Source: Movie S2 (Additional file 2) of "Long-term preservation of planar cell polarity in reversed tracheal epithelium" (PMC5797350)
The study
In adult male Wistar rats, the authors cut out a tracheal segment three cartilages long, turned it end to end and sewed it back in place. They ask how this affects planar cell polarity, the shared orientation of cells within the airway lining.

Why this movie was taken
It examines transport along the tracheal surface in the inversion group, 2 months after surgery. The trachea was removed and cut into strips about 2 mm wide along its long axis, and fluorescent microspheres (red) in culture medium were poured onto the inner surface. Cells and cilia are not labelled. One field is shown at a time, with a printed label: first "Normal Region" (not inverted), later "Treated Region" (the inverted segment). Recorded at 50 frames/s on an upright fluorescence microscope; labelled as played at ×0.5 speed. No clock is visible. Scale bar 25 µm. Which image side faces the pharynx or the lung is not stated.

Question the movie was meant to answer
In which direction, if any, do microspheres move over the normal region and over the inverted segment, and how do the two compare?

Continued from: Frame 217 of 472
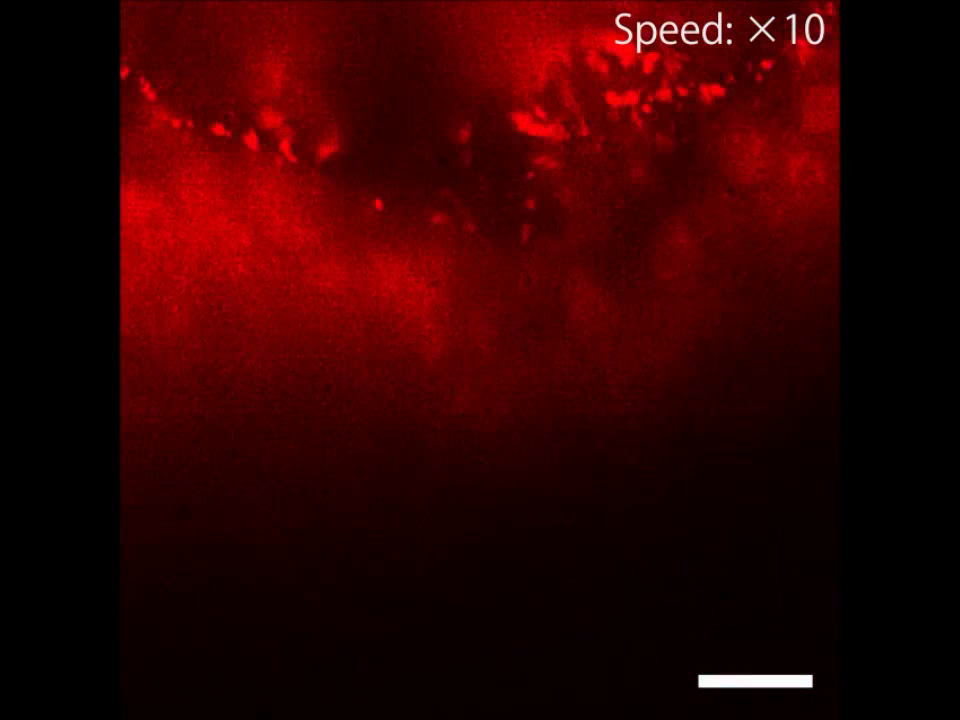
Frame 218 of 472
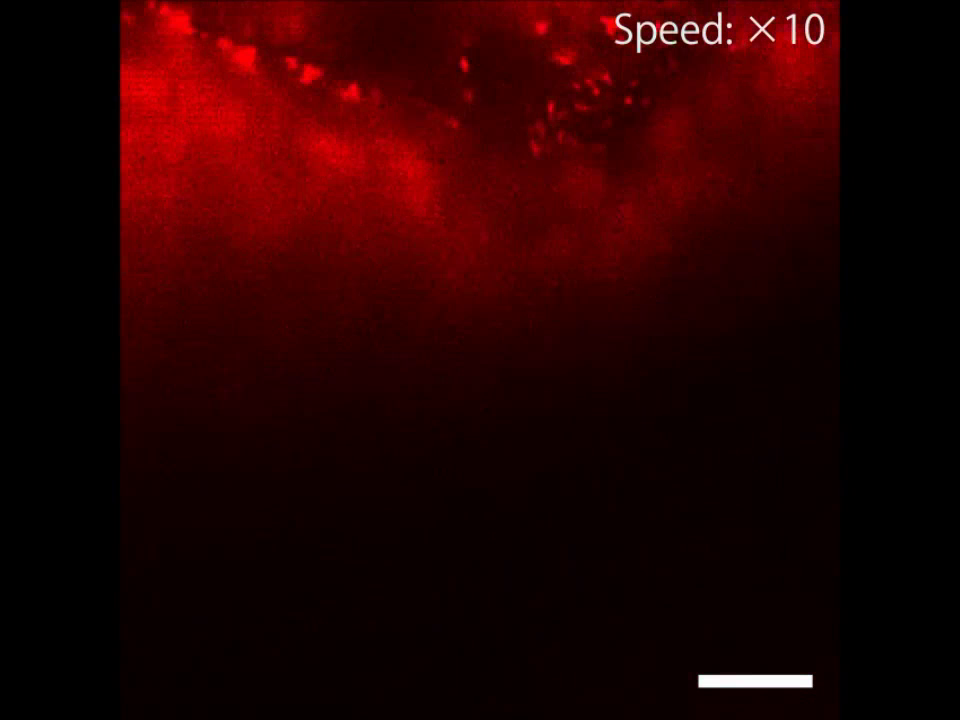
The lining, with its attached microspheres, is probably being carried through the view as one piece, so this step again gives no readable ciliary transport. The blurred tissue glow beside the pocket rises about 25 µm, and the pocket's lower microspheres rise very roughly 20 µm. Because tissue and particles shift by similar amounts, the view or the strip is likelier to be moving than the cilia to be carrying particles over still cells.

The dark pocket is less empty than I said: a loose group of separate microspheres is now sharp against the neighbouring mound's side, where bars and clumps lay before. They probably came into focus as a different part of the slope entered the focal plane, although true dispersal cannot be excluded at this frame spacing.

Below, the glow fades into a broad dark area without visible microspheres. That could be deeper or out-of-focus mucosa, or a gap in the tissue. It does not show that cilia cleared the surface.

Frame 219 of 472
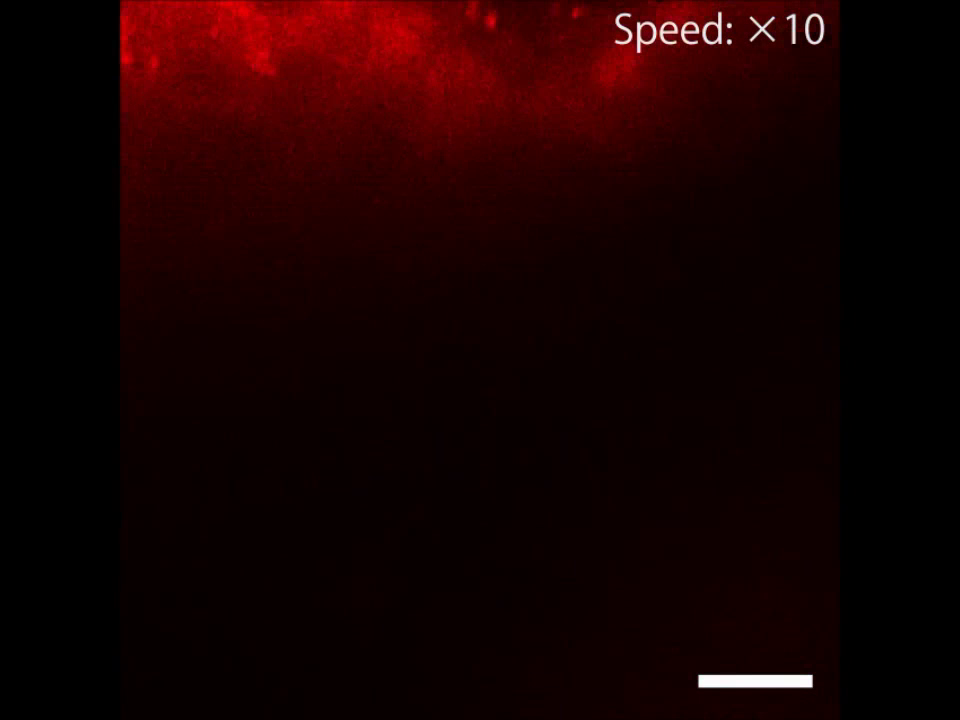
The lining and the microspheres lying on it are probably still being carried out of view together, so this step again shows no ciliary transport. The tissue glow beside the pocket retreats upward by very roughly 20 to 30 µm, continuing the previous shift. The loose group of microspheres is mostly gone with it, leaving only a few sharp ones at the upper edge. Cilia could move free particles this far in about 0.4 s, but they would not carry the mounds along too, so I would not count this as clearance.

Most of the field is now dark and holds no visible microspheres. The strip surface may drop below the focal plane here, or there may be a deep cleft or gap, possibly at the healing join. Darkness alone says nothing about whether ciliated cells are present. A very faint haze low on one side might be more out-of-focus tissue, but is too weak to interpret.

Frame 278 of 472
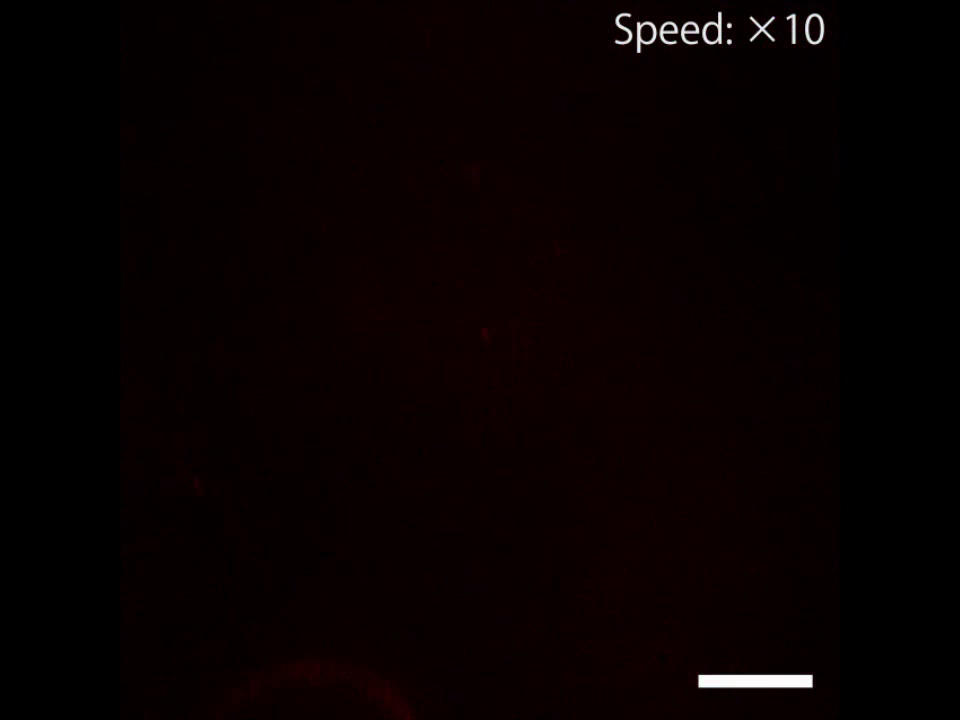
The lining continues beyond the dark stretch, but transport over it has nearly stopped. The tissue carries a mottled surface with many microspheres into view, and then the view rests for about 10 s. Over that patch, most microspheres I can match, on both sides of the field, keep their places on the tissue or creep down the field by only a few µm/s. Flow like the normal region's would carry them more than 20 µm in each step.

These microspheres are therefore probably stuck to cells or mucus, or lie in almost still fluid. A few cilia, poorly aligned cilia, or mucus over a healing join could each explain that; fluid pulled opposite ways by neighbouring regions could too. The creep is too weak to name a ciliary direction, and fast free microspheres could have escaped matching.

Later the view travels on, over dense, bright, bead-covered tissue and a compact cluster, with well-matched microspheres again rising by the same distances as the tissue. The view then darkens. The faint arc at the end, about 45 µm across, could be a mucosal bump or a defocused object. No label yet marks the inverted segment, so its ciliary direction remains unknown.

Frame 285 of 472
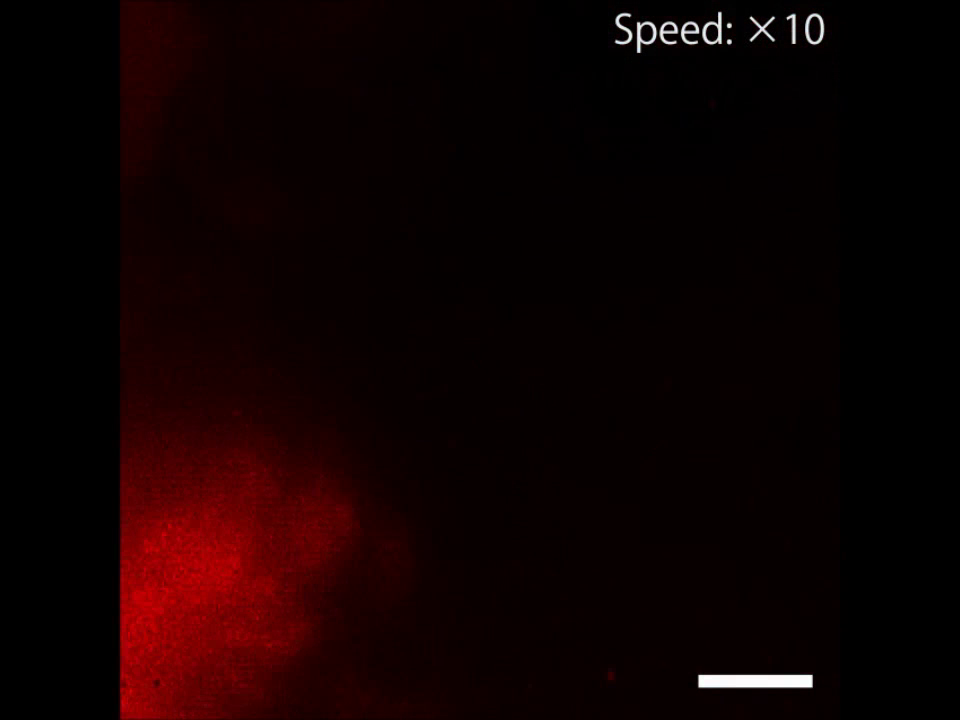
The lining probably passes through another raised, uneven stretch here, and still shows no readable ciliary transport. A broad, lobed glow, brighter than the faint haze before it, spreads in from one side. Between the last two frames, its edge and a second glowing patch shift up the field by roughly 30 µm together, which fits travel across the tissue rather than cilia carrying free particles. The glow could be out-of-focus mucosa, autofluorescent scar or densely trapped microspheres.

The faint arc belongs to a nearly complete ring about 50 µm across, with a dark centre and a rim that looks beaded at one point. My mucosal-bump reading now looks less likely: so regular a circle better suits an air bubble or mucus droplet with microspheres on its surface, though an optical section through a rounded bump remains possible. A second curved rim follows nearby. Few free microspheres are visible, so clearance cannot be judged, and the inverted segment is still unlabelled.

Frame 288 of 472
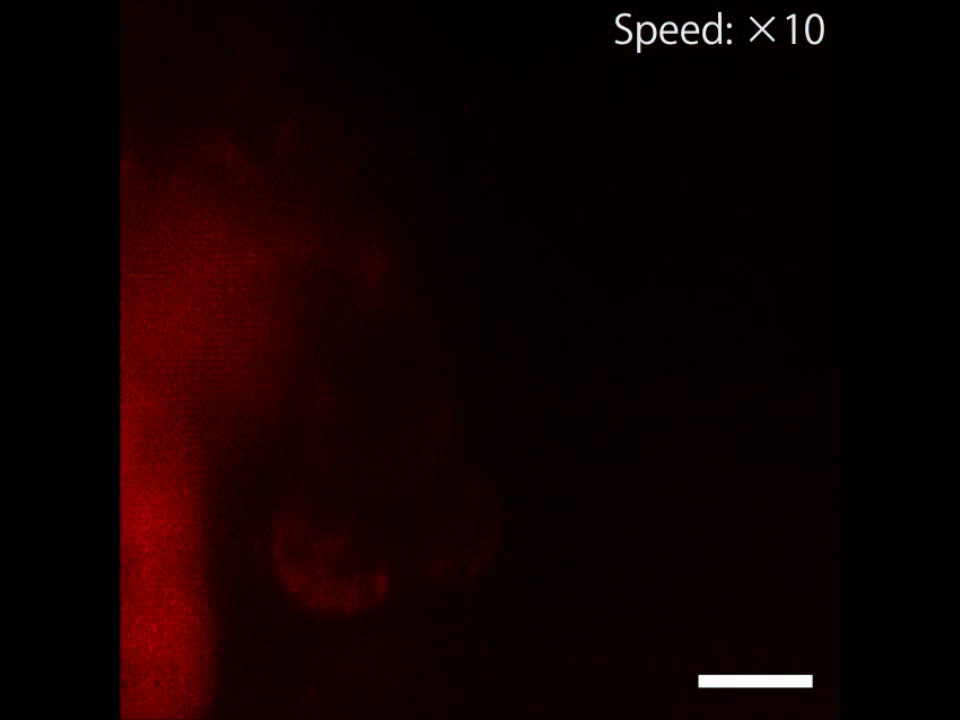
The lining here is probably a raised, lobed piece of tissue passing through the view, and it again gives no readable ciliary transport. The glow's upper margin, a small bright knot on its flank and the rounded bodies below all rise together, by about 10 to 15 µm in one step and 30 to 35 µm in the next. Free particles carried by cilia would not take the tissue with them, so the view or strip is moving.

Two rounded bodies, roughly 25 and 18 µm across and brightest along their lower rims, lie beside the main glow. Because they travel with it, they are probably attached: mucosal bumps, or mucus droplets coated with microspheres. That makes my bubble reading of the earlier ring less secure. The brightest glow now has a nearly straight edge, which could be a fold, scar or suture at a join. Only isolated free microspheres appear, none trackable.

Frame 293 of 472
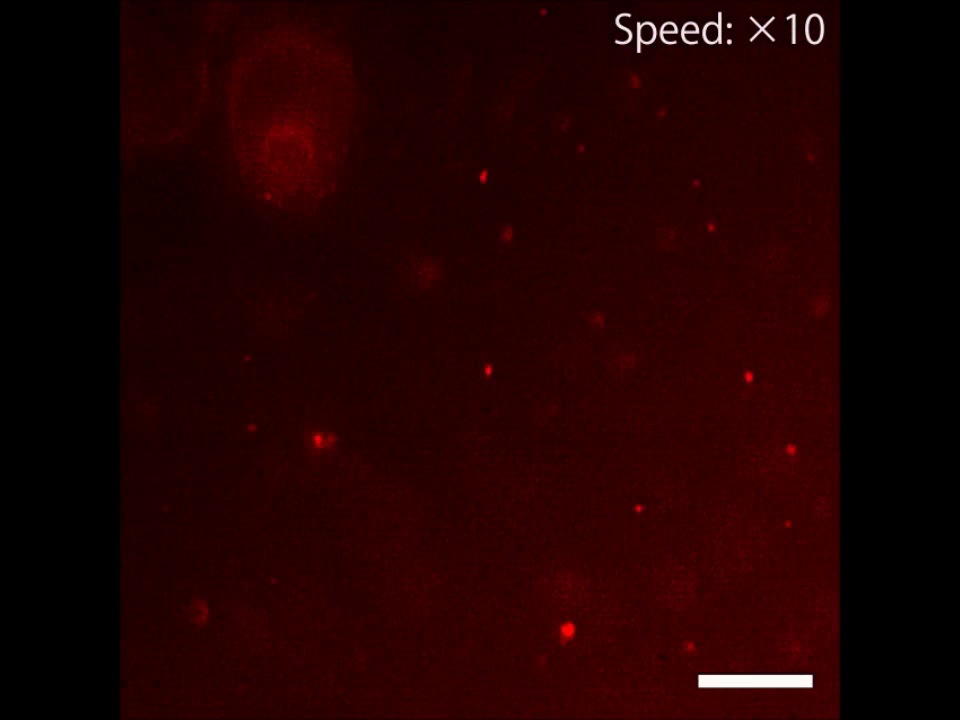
The lining may be carrying microspheres only weakly here, if at all. For the first three steps, the microspheres I can match rise by the same distance as the straight-edged tissue glow or the ring-shaped bodies, roughly 50, 50, then 30 µm, and several do so again over the next jump of nearly 80 µm. If each step is about 0.4 s, the normal region's flow would add about 20 µm of separation per step, yet the mismatch is only a few µm.

These microspheres are therefore probably stuck to cells or mucus, or lie in still fluid, like most of those over the earlier resting patch. In the last step one bright microsphere still keeps pace, but others are hard to match, so weak or patchy flow remains possible.

A body about 28 by 40 µm with a smaller ring inside it travels with the tissue, suiting an attached droplet or bubble better than a simple bump. More microspheres then appear over a hazier surface, compact rather than streaked as travel slows. No label yet marks this as inverted epithelium.

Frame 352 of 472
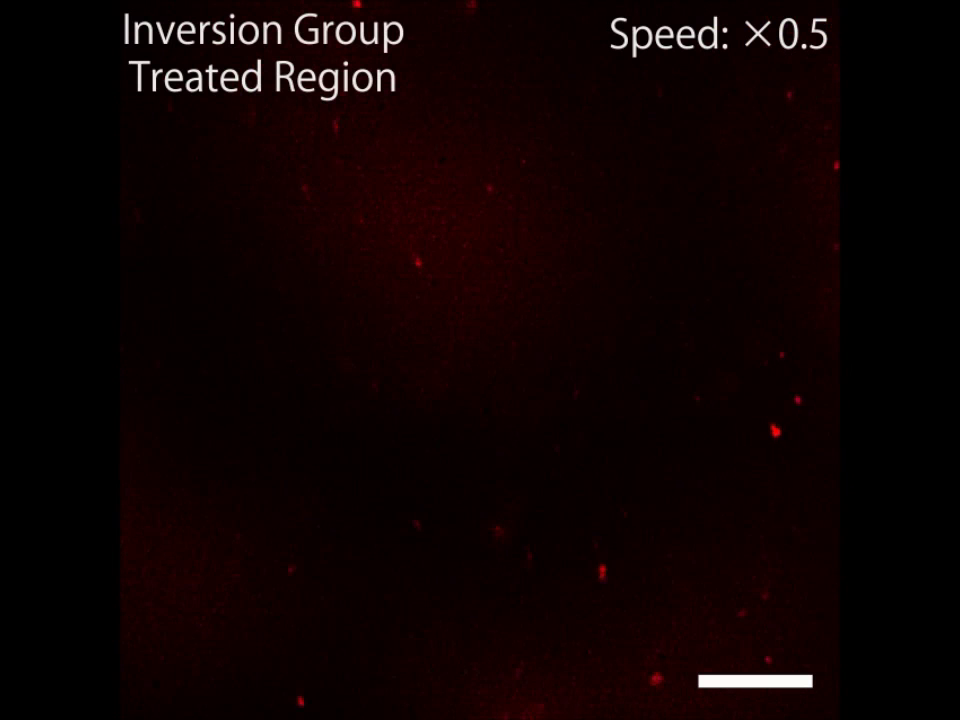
The inverted segment's cilia are probably driving flow opposite to that of the normal region. At the start of this stretch, most matched microspheres still rise only as far as the tissue does, so fluid there remains nearly still. The view then travels roughly 0.7 mm further and comes to rest. Over the motionless tissue glow, free microspheres now run down the field, by about 25 to 40 µm per ×10 step. Once the treated-region label and the slow playback return, nearly all descend together at about 95 µm/s, with a slight sideways drift. That is faster than the normal region's 60 µm/s or so.

The tissue can be followed step by step from the normal region to here. It slides along one nearly straight line without an obvious turn, so a rotated view is an unlikely explanation. The graft's multiciliated cells have therefore probably kept their original polarity, as if the planar polarity cues inside the segment outlasted those from its neighbours. Opposed directions also make one shared drift after the pour less likely, though local recirculation remains possible. Weak movement in the preceding stretch should not be taken as typical of the graft.

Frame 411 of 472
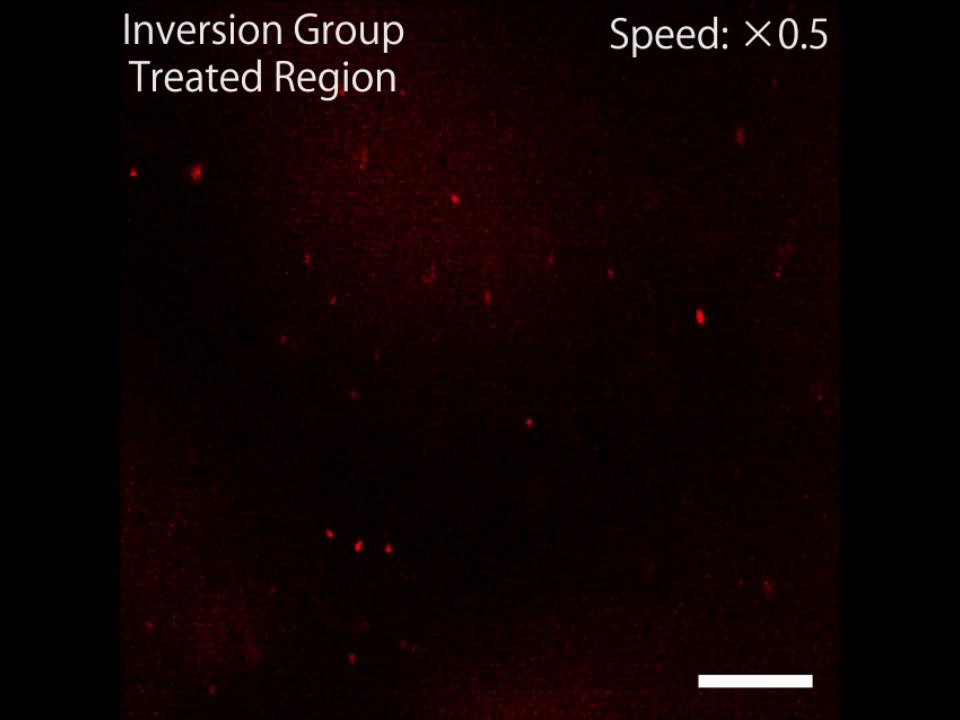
The inverted segment's cilia are probably sustaining the reversed flow, since nearly all the microspheres I can follow keep moving down the field, with a slight shared sideways drift, over near-stationary tissue glow. The typical speed holds at about 95 µm/s, with most single microspheres between roughly 80 and 105 µm/s. It is nearly the same in all parts of the field, so the flow here is more even than in the normal region.

New microspheres enter from above on similar paths, as coordinated effective strokes across many cells would produce. This strengthens the idea that the graft kept its original polarity after 2 months, although local recirculation is still not excluded. The faster flow need not mean stronger cilia; height above them could differ.

Because the view reached the graft by travelling down the lining, the two flows run away from each other. They probably diverge around the crossed join, which would fit the long, nearly still stretch where microspheres stayed with the tissue.

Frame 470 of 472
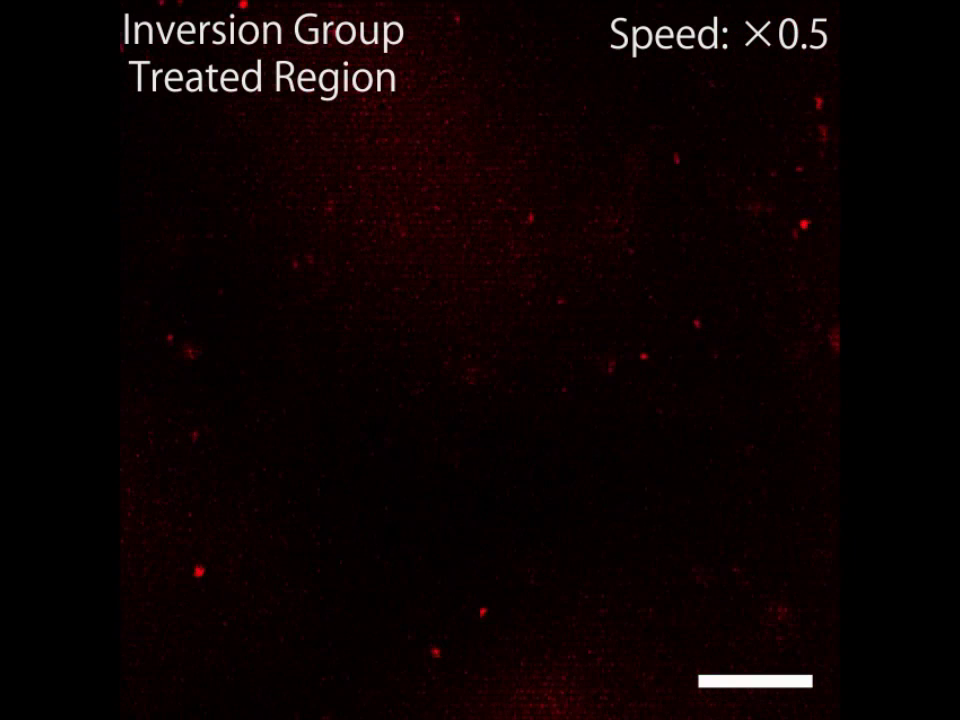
The inverted segment's cilia are probably still driving coordinated flow opposite to the normal region's. Nearly every microsphere I can match keeps moving down the field with a small shared sideways drift, while the tissue glow stays put. The typical speed is again about 95 µm/s, unchanged from the stretch before, and I see no convincing reversals. Some sharpen or blur as they go, probably by changing height.

The lack of a slowdown argues somewhat against motion left from the pour, though this stretch lasts only about a second. The graft probably kept its polarity for 2 months. Long-lived ciliated cells could hold it: in mouse trachea they are post-mitotic and lost on average only about once every 6 months [PMC4518462], so many may predate the surgery if the rat is similar. Cells already aligned within the graft could also pass their polarity to new ones; unlabelled cells cannot show which.

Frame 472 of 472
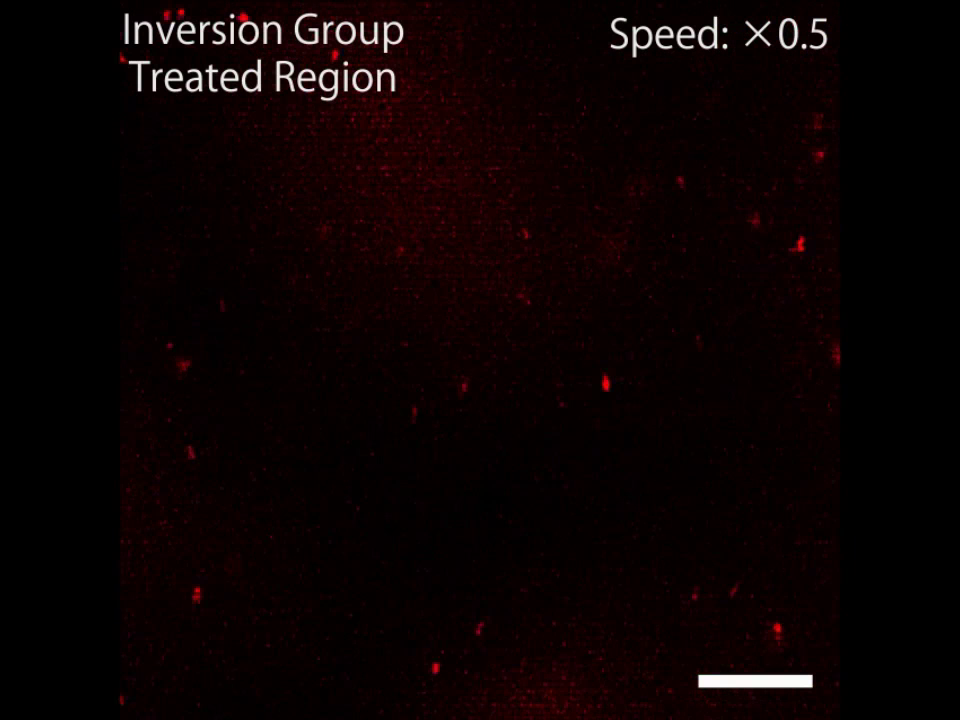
The inverted segment's cilia are probably still driving flow opposite to the normal region's as the movie ends. Every microsphere I can match moves down the field again, most by about 3.5 to 5 µm in these two frames, while the tissue glow stays still. That agrees broadly with the earlier speeds, though two frames are too few to refine them. One microsphere near the side covers only about 2 µm, perhaps because it sits at a different height or over weaker cilia. Near the centre, one bright microsphere fades as its dimmer neighbour sharpens, which fits small height changes in the fluid rather than a sudden sideways jump.

Together, the two labelled fields favour retained polarity within the graft over realignment or lost coordination at 2 months. The straight passage between them makes a rotated view unlikely. This remains an inference from flow: cilia and polarity proteins are unlabelled, and local recirculation is not excluded. In the animal, backward flow here could hinder mucus clearance, but these frames cannot test that.

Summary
In a healthy trachea, multiciliated cells aligned by planar polarity push fluid and mucus toward the pharynx. Here microspheres report that net flow; cells and cilia are unseen.

In the normal region (frames 1–124, about 2 s), microspheres moved steadily up the field at close to 60 µm/s, with single ones from about 30 to 80 µm/s, faster on one side than the other. Early in the ×10 stretch (to about frame 160) free microspheres still rose past attached ones over motionless tissue. From frame 173 to about 329 the view travelled roughly 3 mm in a nearly straight line along uneven lining with clefts, mounds and ring-shaped bodies. Between about frames 230 and 304, most matched microspheres stayed with the tissue, so transport there was slight.

In the inverted segment (at rest from about frame 329, labelled 341–472, about 2 s), nearly all trackable microspheres moved down the field at about 95 µm/s over still tissue. The graft's ciliated cells were therefore probably beating in coordination, with their original polarity kept for 2 months rather than reset by neighbouring epithelium. How they kept it is not shown.

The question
Microspheres move in a coordinated way over both regions, but in opposite directions: up the field over normal epithelium (frames 1 to about 160) and down it over the inverted segment (about frames 329–472). I saw no convincing reversals in either field.

The movie answers the direction comparison clearly, because the tissue can be followed from one field to the other without an obvious turn. In the paper's control-group movie, with a similar straight passage, microspheres move the same way over both labelled regions, at about 75 µm/s, so the reversal goes with inversion. The biological question is answered only partly. Because the pharyngeal side is not stated, "toward the lung" over the graft is inferred from normal airway behaviour. Cilia are unlabelled, only one field per region is labelled, and there is no cilia-stopped control, so local recirculation remains possible. Leftover motion from the pour is less likely, since neither flow faded much.

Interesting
1. The graft's microspheres move faster, about 95 against 60 µm/s, and more evenly. This could mean denser or faster-beating cilia, or particles at a different height. The control group's normal field runs at about 77 µm/s, so variation between fields is large. Confidence in a ciliary difference is low. Track microspheres at fixed heights in several animals, with beat-frequency imaging and acetylated-tubulin staining.

2. The view travels down the lining from normal tissue to graft, so the flows diverge around the crossed join and would converge at the other. In between, over a millimetre or more (about frames 230–304), matched microspheres kept pace with the tissue, suggesting sticking, few cilia or still fluid. Confidence is fairly high for divergence, moderate for a slow zone, low for its cause. Map flow across both joins and stain mucins; mucus should collect at the convergent one. Staining cilia and Vangl or Frizzled would show whether polarity switches abruptly or over many cells.

3. Ring-shaped bodies about 18–50 µm across appear in frames 278–293, several travelling with the tissue. They could be attached mucus droplets, mucosal bumps or air bubbles. Confidence is low. Test with mucin and nuclear staining, optical sectioning and degassed medium.

